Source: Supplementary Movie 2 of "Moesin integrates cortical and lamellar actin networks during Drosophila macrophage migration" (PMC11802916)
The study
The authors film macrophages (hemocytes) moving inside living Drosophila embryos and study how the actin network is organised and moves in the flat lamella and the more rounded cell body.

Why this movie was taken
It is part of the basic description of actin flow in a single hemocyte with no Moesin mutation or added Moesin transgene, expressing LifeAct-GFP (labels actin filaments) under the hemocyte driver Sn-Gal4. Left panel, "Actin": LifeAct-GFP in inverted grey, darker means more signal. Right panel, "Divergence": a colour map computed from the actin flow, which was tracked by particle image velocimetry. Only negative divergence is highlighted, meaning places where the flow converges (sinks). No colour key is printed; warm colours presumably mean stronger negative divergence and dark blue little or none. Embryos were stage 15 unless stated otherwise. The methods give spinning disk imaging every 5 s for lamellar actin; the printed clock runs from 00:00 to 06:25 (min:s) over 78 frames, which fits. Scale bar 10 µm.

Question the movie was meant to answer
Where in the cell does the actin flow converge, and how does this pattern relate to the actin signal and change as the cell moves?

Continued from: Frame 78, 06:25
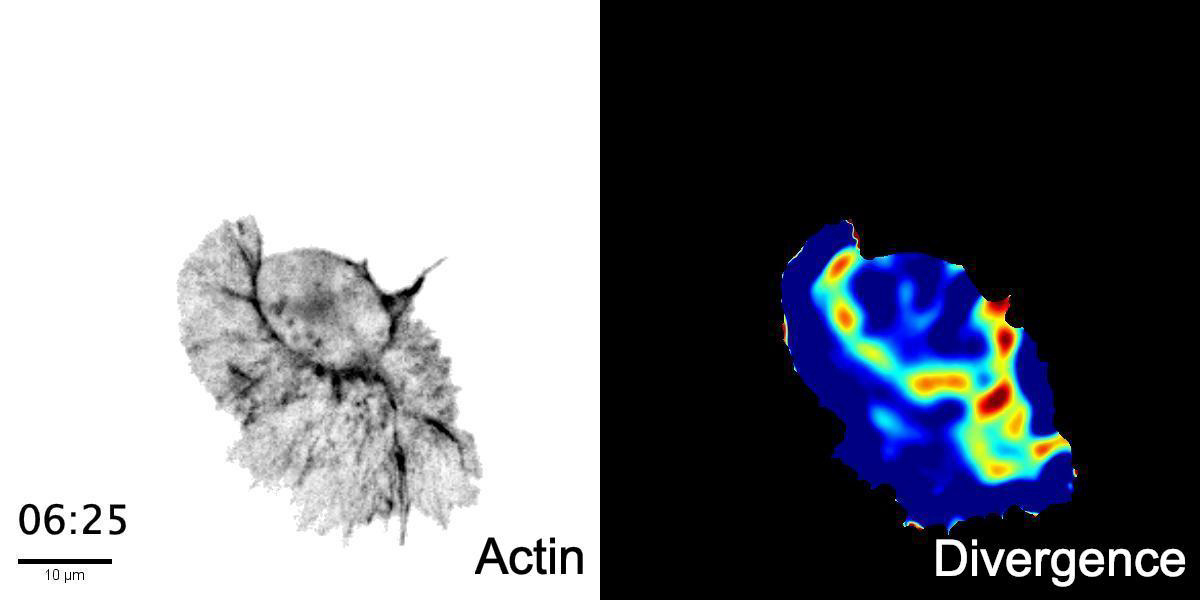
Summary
This hemocyte moves by continually remodelling its thin lamella around a thicker body. Filaments probably assemble near the rim, flow inward, and are compacted or disassembled where the flow converges. At 00:00 the cell spreads lobes in several directions. By 00:45 one set has merged into a broad lamella, and the opposite lobe withdraws through intense sinks (02:25–03:00), leaving thin strands that are gone by 04:30. The body shifts only slightly during this withdrawal. A lobe that sprouts beneath the body at about 02:10 grows into the new front, while the old lamella narrows into an arm filled with strong sinks (04:30–05:20) and collapses by 06:10. The body moves into the new lamella mainly from about 05:00, travels fastest at 05:20–05:40 (about 3.5 µm/min) and pauses by 06:25, when the lamella wraps around it with actin bundles and sinks along much of their border. Advance, withdrawal and convergence are thus local, and the cell changes direction by replacing one lamella with another.

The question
The movie answers this partly. Flow converges mainly in the inner lamella, often near the body border, and in withdrawing regions; advancing rims and most of the body stay quiet. The border band is clearest at 06:25, and sinks in withdrawing sheet at 02:25–03:00 and 05:20. This fits earlier modelling in freely moving hemocytes, where actin network stress is concentrated around the cell body (PMC4398973). The sinks move as the cell re-orients, leaving the old arm and surrounding the body behind the new front. Actin density matches only loosely: the correlation is near zero for much of the movie and reaches only about 0.4 at 06:10–06:25, and strong sinks lie in pale sheet at 00:00 and 04:30. The rear sink at 03:05–03:20 covers an empty gap and should be ignored. One cell, an unlabelled colour scale and no myosin or turnover marker leave generality, magnitude and cause unresolved.

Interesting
Body movement begins while the old arm is still attached (05:00–05:40), before most of the arm's tip recoil, and is directed partly towards the arm's side. A tug-of-war released by losing the arm would predict movement away from it; in colliding hemocytes, cutting the tense actin network did push the body away from the cut (PMC4398973). Traction from the new lamella, or contraction of the trailing cortex, where a dense actin patch appears at 05:25–05:55, may matter more. I am fairly sure of the order, but not of the cause; laser-cutting the arm or the patch while tracking the body, myosin II and adhesions would test it.

Strong convergence in the pale arm (04:30) precedes its single dense bundle (05:20), which forms as two marginal bundles zip together while total LifeAct changes little until about 05:00. Contraction may therefore build bundles by sweeping existing filaments together. I am fairly sure of the sequence in this arm. Myosin II co-imaging, acute myosin inhibition and time-lagged correlation across many cells would test it.

Rounded, LifeAct-poor areas are present in the body, clearest at 03:55. They may be phagosomes, since vacuoles in embryonic macrophages typically hold engulfed apoptotic cells; however, vacuolation is at most weakly related to migration speed (PMC7428013), so an effect of such cargo on movement is doubtful. My confidence is low, because they could be other organelles or uneven cortex. A lysosomal or apoptotic-corpse marker, and comparison with embryos lacking apoptosis, would test it.

